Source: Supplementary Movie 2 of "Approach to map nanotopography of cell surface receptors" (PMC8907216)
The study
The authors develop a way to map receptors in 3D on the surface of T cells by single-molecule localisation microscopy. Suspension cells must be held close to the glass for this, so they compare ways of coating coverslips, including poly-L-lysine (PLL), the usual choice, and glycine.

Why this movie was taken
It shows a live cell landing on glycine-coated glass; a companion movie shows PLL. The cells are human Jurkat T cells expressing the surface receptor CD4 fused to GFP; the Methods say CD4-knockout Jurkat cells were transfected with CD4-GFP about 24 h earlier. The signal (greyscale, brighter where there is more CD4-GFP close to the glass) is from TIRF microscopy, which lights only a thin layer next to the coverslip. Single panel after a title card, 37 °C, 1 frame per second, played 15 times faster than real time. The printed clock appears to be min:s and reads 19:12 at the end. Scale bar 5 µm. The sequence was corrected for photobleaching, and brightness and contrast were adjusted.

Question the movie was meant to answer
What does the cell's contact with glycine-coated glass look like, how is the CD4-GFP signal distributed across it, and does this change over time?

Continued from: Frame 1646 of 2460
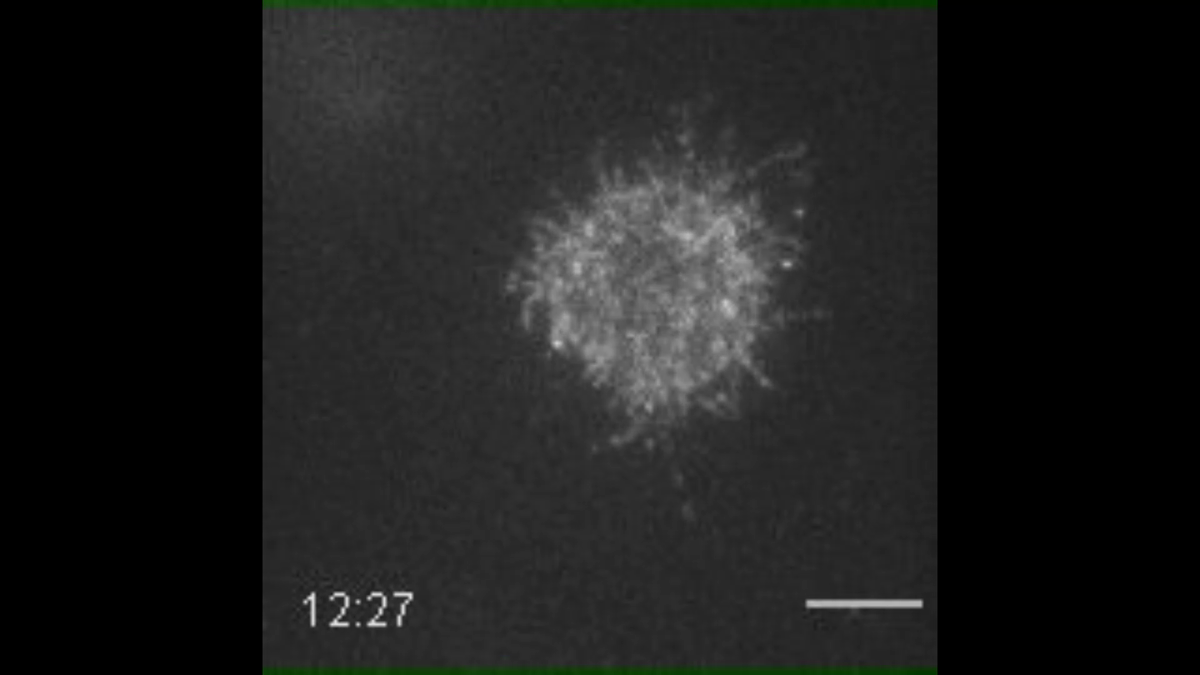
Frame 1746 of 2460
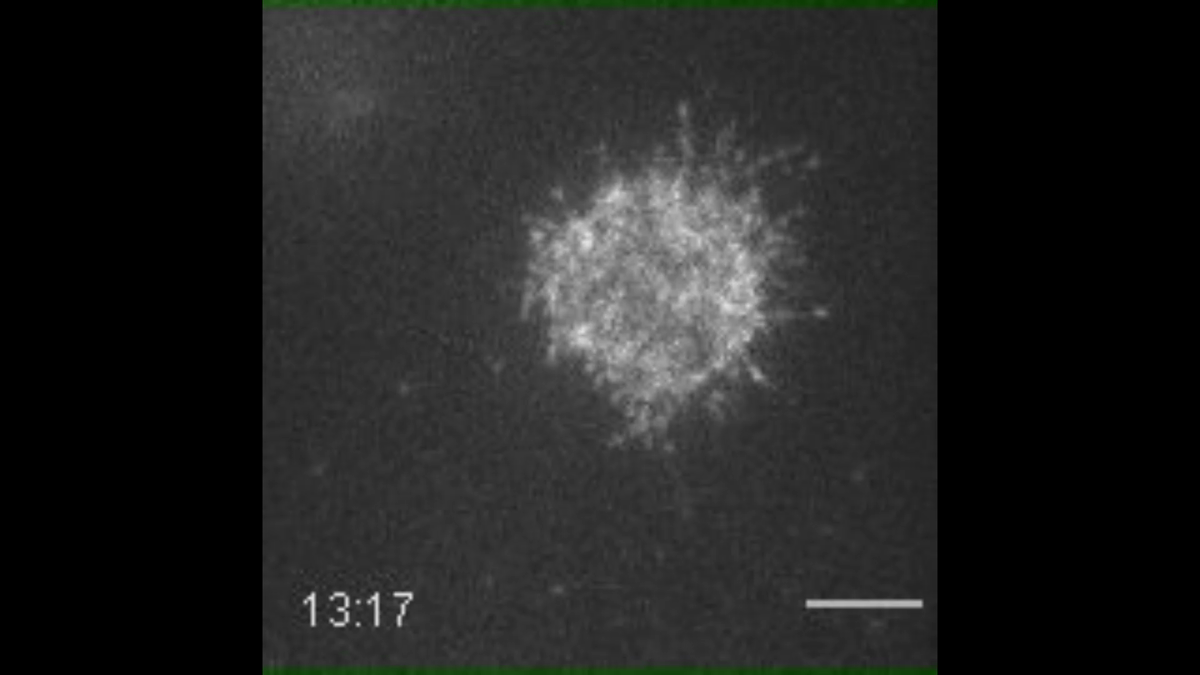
The T cell holds its dense contact near 10 µm across, but the membrane within it keeps reorganising. Patches of CD4-GFP appear and fade within about 10 s, including a short bright arc right of centre at 13:10 that is no longer distinct at 13:17. Changing membrane height, probably driven by cortical actin, seems likelier than stable CD4 clusters, though diffusion could also contribute. The centre is often dimmer than the margin, but its size and contrast vary, so this still does not show sorting.

The lower protrusion flickers rather than letting go: its shaft shows at 12:52 and 12:55, a spot marks its tip at 12:57 and 13:02, and only a faint trace remains at 13:10–13:17. The tip is probably still held while the shaft moves in and out of the lit layer. The right filament persists, while the two bright flank spots are gone by 12:35, arguing against firmly attached membrane remnants.

The neighbouring glow stops drifting by about 12:37 and then keeps its place, with a small brighter streak inside it, so the second cell is probably held close to the glass there without spreading. Scattered spots away from the cell may be vesicles or debris; none visibly detaches from it.

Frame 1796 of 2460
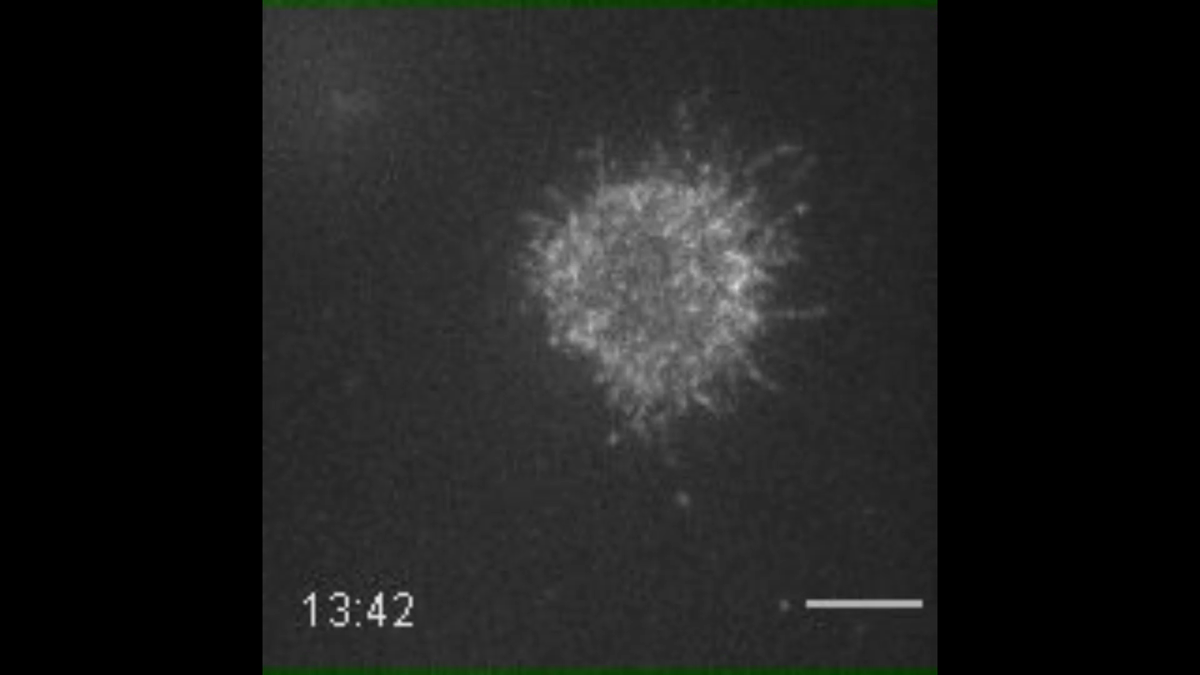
The T cell keeps its dense contact near 10 µm across, while a few attachments persist amid rapid membrane turnover. The spot about 2.5 µm below the contact bears on the lower protrusion: it brightens at 13:22, 13:35 and 13:42, and each time returns within about 0.6 µm of the same site, just inward of where the tip lay before. Free debris appears at scattered places, so this is more likely the protrusion's tip, creeping slowly toward the cell, with its shaft now mostly above the lit layer. The right filament also keeps its shaft and tip position, whereas the top spike breaks into spots by 13:42.

Inside the contact, bright CD4-GFP foci change within seconds, but the margin stays somewhat brighter and the dim centre is evident from 13:30 to 13:42. The centre is probably slightly raised; local loss of CD4 remains possible, as no separate membrane marker is present. Mottled signal still fills it, so exclusion is not shown.

The neighbouring glow keeps its place, with its small streak still detectable, but gives no sign that the second cell is spreading.

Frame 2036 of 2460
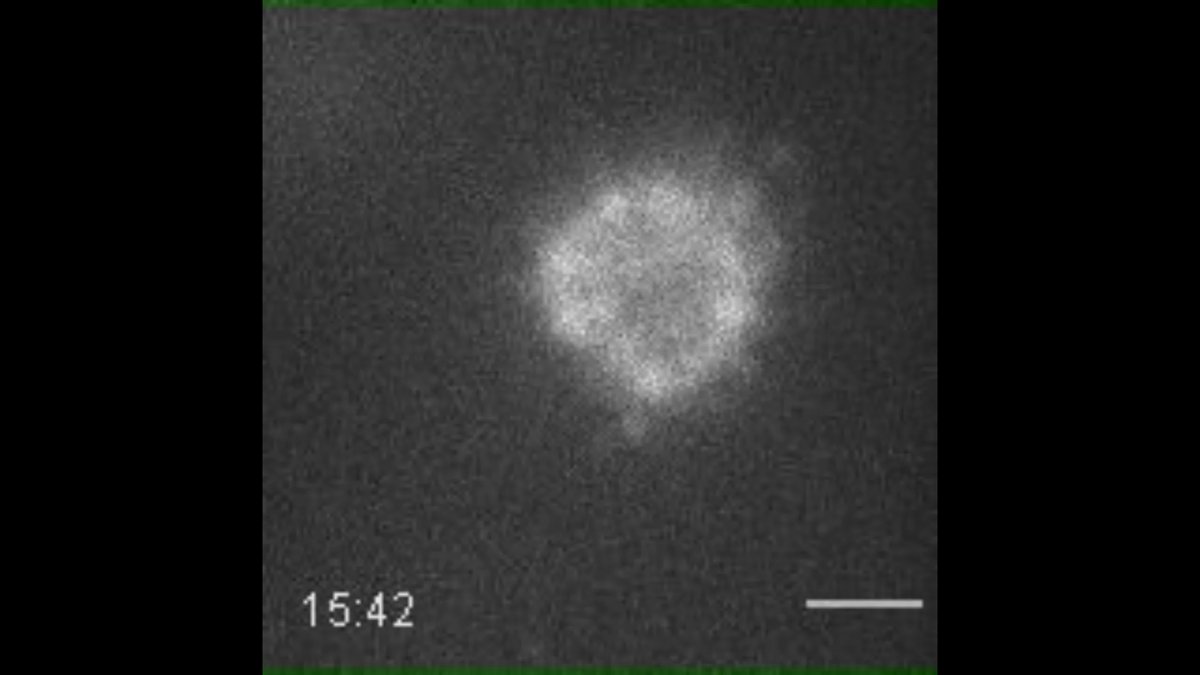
The T cell keeps its dense contact between about 9 and 10 µm across while loosening some attachments and keeping others. The outlying spot below the cell slides inward, ending roughly 1 µm nearer the body by 14:12, and is then only faint, so that long-held tip is probably being drawn in. The right filament, bright at its tip at 14:02, is faint at 14:22 but shows its full length again from 14:30 to 15:20, and its tip spot is still on nearly the same site at 15:35. Its shaft probably lifted and settled while the tip held. Nearer the body, the lower fringe withdraws to leave a short, changing protrusion, and a spike on the lower right flank is still visible at 15:40.

Inside, CD4-GFP foci keep rearranging. The abrupt smoothness at 15:42 blurs spikes and interior together, which points to defocus rather than flattening. Yet that blur averages out the fine mottling and still leaves a brighter margin, strengthening the case for a real difference in average signal. A slightly raised centre remains the likelier cause, with less CD4 there still possible.

In the neighbouring glow, faint spots recur at two fixed sites, so the second cell is probably tethered there without spreading.

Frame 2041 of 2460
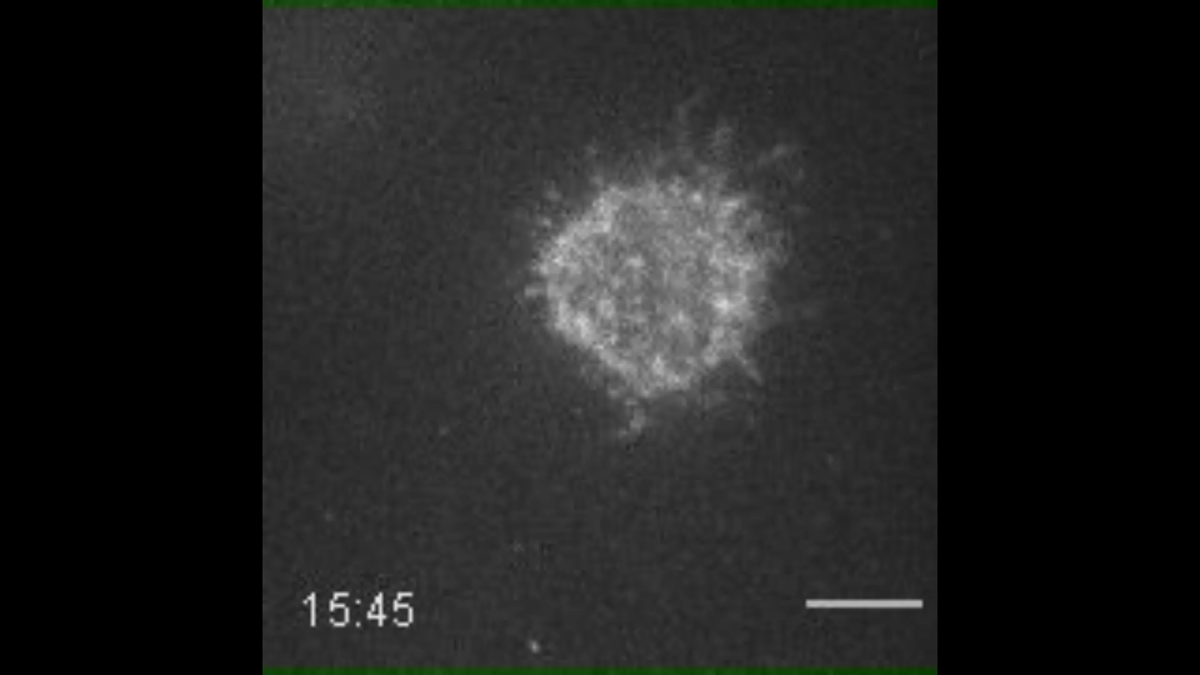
The T cell itself has changed little in these three seconds: its contact is still just under 10 µm across, and its rough surface and fringe of spikes were there all along. Fine CD4-GFP mottling and thin spikes return together by 15:45, too quickly and too uniformly for the cell to have rebuilt them, which confirms that the smoothness at 15:42 was defocus and not flattening.

The lower right spike is back, so that attachment has probably held since at least 15:22. The short lower protrusion now shows a hooked shape about 1.5 µm long, and only a faint trace remains where the right filament lay.

The sharp view also supports a brighter margin, now as a broken band of CD4-GFP patches. Several distinct foci lie inside it, so the dimmer interior still holds CD4 near the glass. A slightly raised, uneven membrane touching at many small points would explain this, though local differences in CD4 density remain possible.

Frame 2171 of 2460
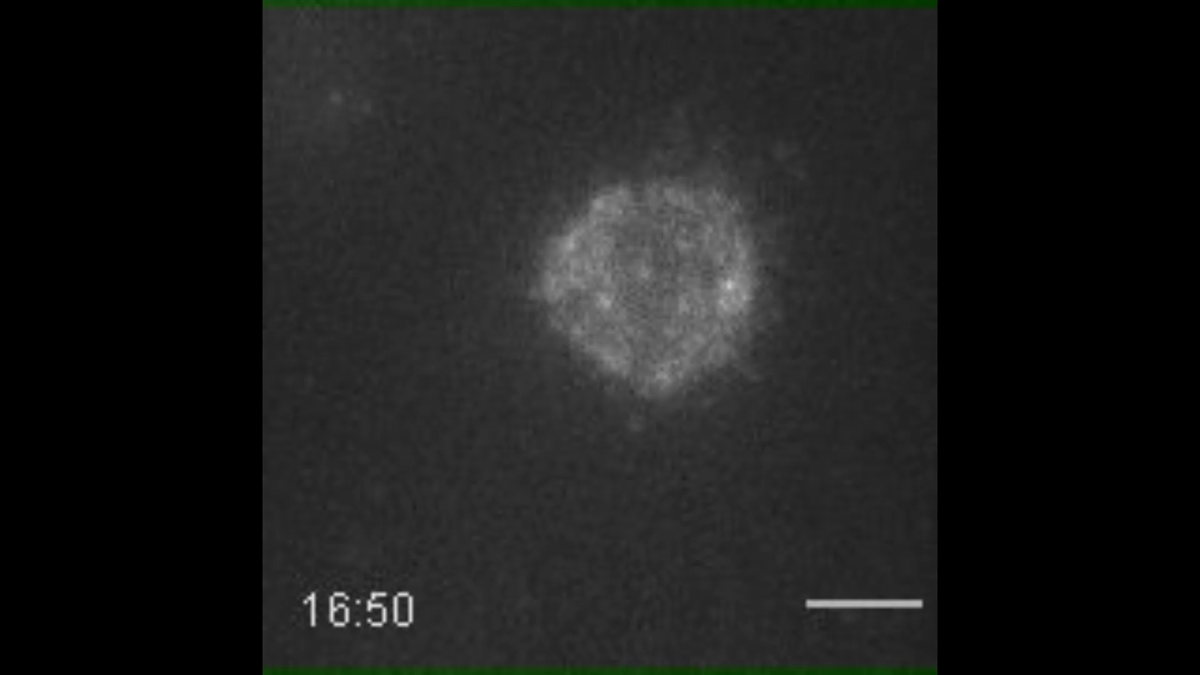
The T cell keeps its contact at about 9–10 µm without detaching, while its fringe of spikes thins to stubs and spots. Membrane between attachments is probably retracting or lifting away from the glass. Its short lower protrusion loses the hooked shaft by 16:07, yet a CD4-GFP spot stays within about 0.5 µm of the same place through 16:50, so the tip is probably still held while the shaft lifts or retracts. The lower right spike is distinct until about 16:10, then only intermittent and faint.

The brighter margin persists around a dim centre, most clearly at 16:07 and 16:50, although its patches keep rearranging. A bright focus at the upper left edge, seen from 16:17 to 16:25, is gone by 16:27, too brief for a stable CD4 domain and more consistent with a passing ruffle or a microvillus touching down. By 16:50 the whole cell is dimmer and softer, probably from focus or illumination rather than CD4 loss or flattening, and a compact patch on the right flank stands out.

The neighbouring glow stays in place and again shows one or two small spots at 16:50, at the sites where they appeared before. The second cell is probably still held there by protrusions or a small contact, without spreading.

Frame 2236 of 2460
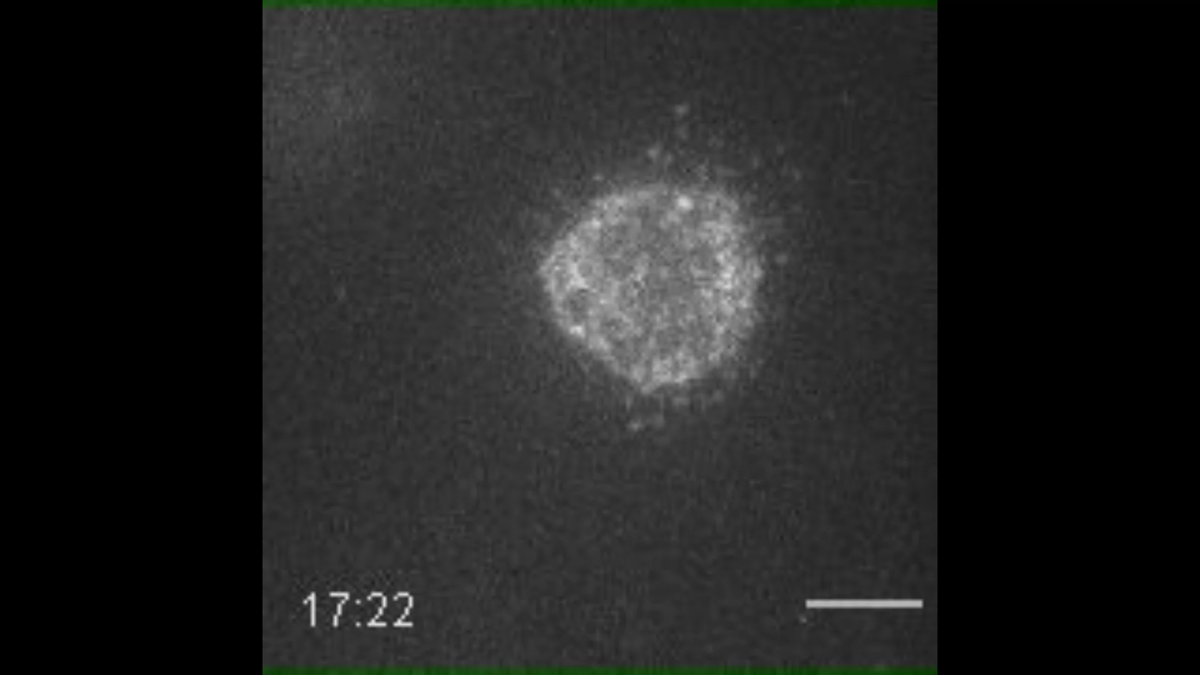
The T cell keeps its contact about 9–10 µm across, surrounded by small CD4-GFP spots that stay put while membrane between them is mostly unlit. Above it, one spot about 3 µm beyond the margin holds its place from 16:55 to 17:22, and another, nearer, from at least 17:05. The lower spot also stays within about 0.5 µm, gaining a neighbour by 17:22. Particles elsewhere come and go, so these are probably held protrusion tips, though membrane left behind is possible.

Mottling returns by 16:55, so the earlier softness was mainly focus. CD4-GFP brightens on the left flank at 17:00; the dim centre is clear then, less marked at 17:12 and a little clearer again by 17:22, and it holds signal throughout. Shifting membrane height fits this better than lasting sorting. A lower-left focus fades at 17:12 but returns at nearly the same site, perhaps a repeatedly touching protrusion.

The neighbouring glow keeps its place, but its spots are now barely detectable. They may have lifted slightly, and their fading does not show that the second cell has let go.

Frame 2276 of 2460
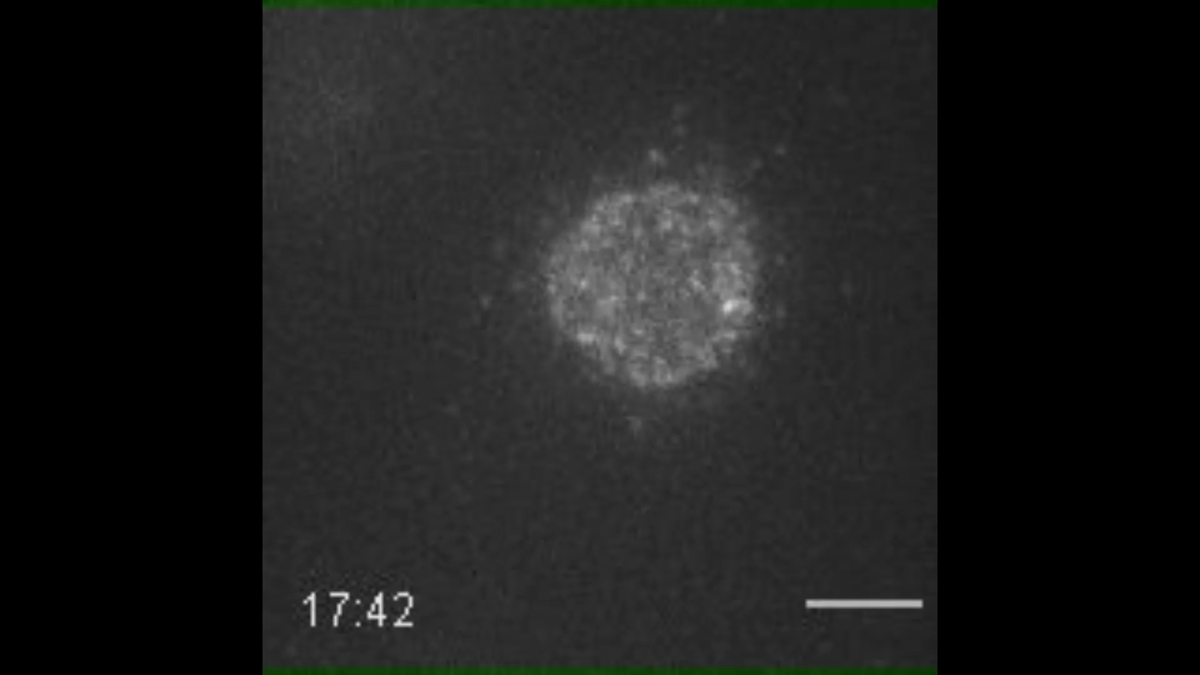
The T cell keeps its dense contact at about 9–9.5 µm, with the left margin slightly blunter by 17:42, while local patches of its membrane keep changing. On the right flank, CD4-GFP stands out as a patch in a softly focused view at 17:27, forms a bright band by 17:30 and is a compact focus about 1 µm across at 17:40 and 17:42, at nearly the site of the patch seen at 16:50. A ruffle or group of microvilli pressing down would produce the band. The compact focus recurs at one place, so it may instead be a fold or CD4-containing compartment lying just above the glass.

The lower left focus recurs within about 0.8 µm, supporting repeated touching there. The nearer upper spot, the lower spot and the farther upper spot all hold their places; the farther one only weakens at 17:40–17:42, as the whole view dims.

The centre stays some 15–20% dimmer than the margin, with only small changes from frame to frame, and still carries mottled signal. The dimming by 17:42 also affects the background, so it does not show CD4 loss.

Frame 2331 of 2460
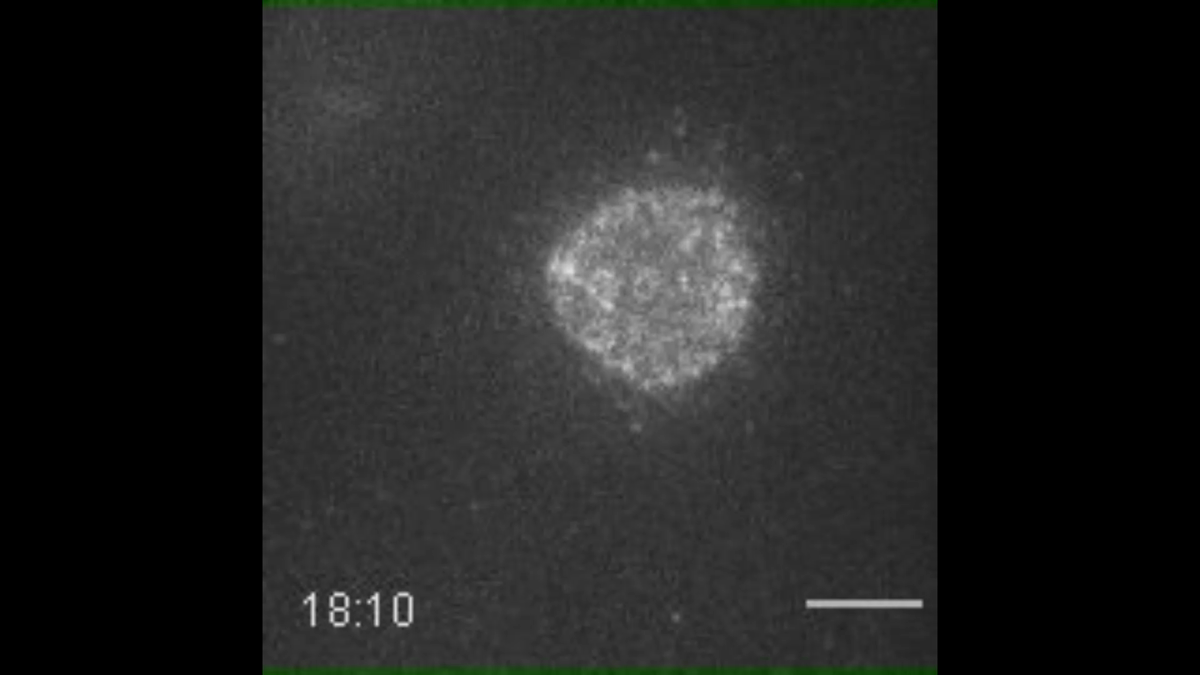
The T cell is reshaping its contact without enlarging it: the dense area stays near 9 µm across, but the lower left flank straightens, leaving a blunt corner on the left by 18:05–18:10. That flank has probably drawn in or lifted slightly while the corner stayed attached.

Close-contact patches keep shifting along the same side. A short CD4-GFP streak at the lower left edge at 17:52 is no longer distinct at 17:55, and by 18:10 the left corner is bright, with a band running about 2 µm inward. The right focus breaks up, brightens again at 17:55 and then spreads out. Passing ruffles or folds explain this better than stable CD4 clusters. The dim centre is clear from 17:52 to 18:05, then partly refills with mottled signal.

The lower spot and the nearer upper spot hold their places. The farther upper spot is distinct again by 17:52 at its old site, so it had not been released.

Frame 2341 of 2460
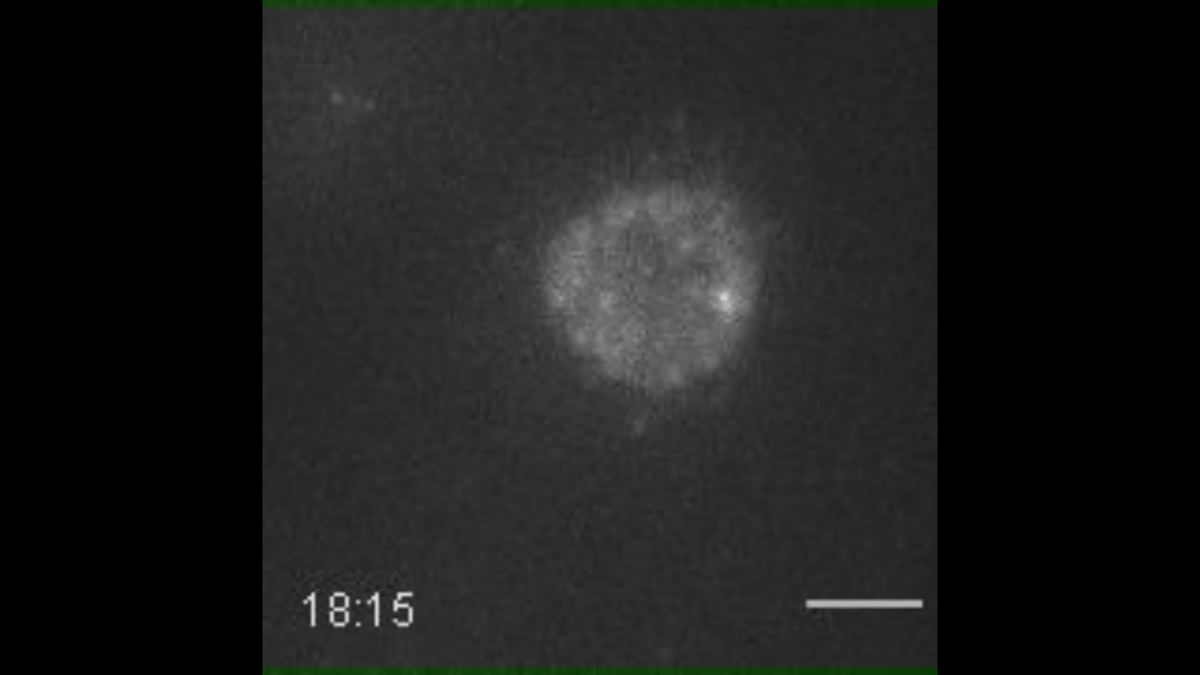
The T cell keeps its contact at about 9 µm, while the close-contact patches along its flanks go on rearranging. By 18:12 the bright left corner has thinned into a narrow ridge, and CD4-GFP has gathered into a band along the right flank, consistent with moving ruffles or folds. The lower spot is still within about 0.5 µm of its site at 18:15, so that tip is probably still held.

At 18:15 the mottling, corner and nearby spikes soften together and the background dims, so the rounder outline is probably a focus change, not flattening or renewed spreading. The dim centre survives the blur.

A compact right-flank focus stands out in this view, within about 1 µm of where it stood in the soft views at 16:50 and 17:27. It therefore probably lies slightly above the glass, perhaps as a fold or CD4-containing vesicles. Two spots in the neighbouring glow likewise brighten at their usual sites. They have kept those sites for minutes, so the second cell is probably tethered, with these structures a little above the glass.

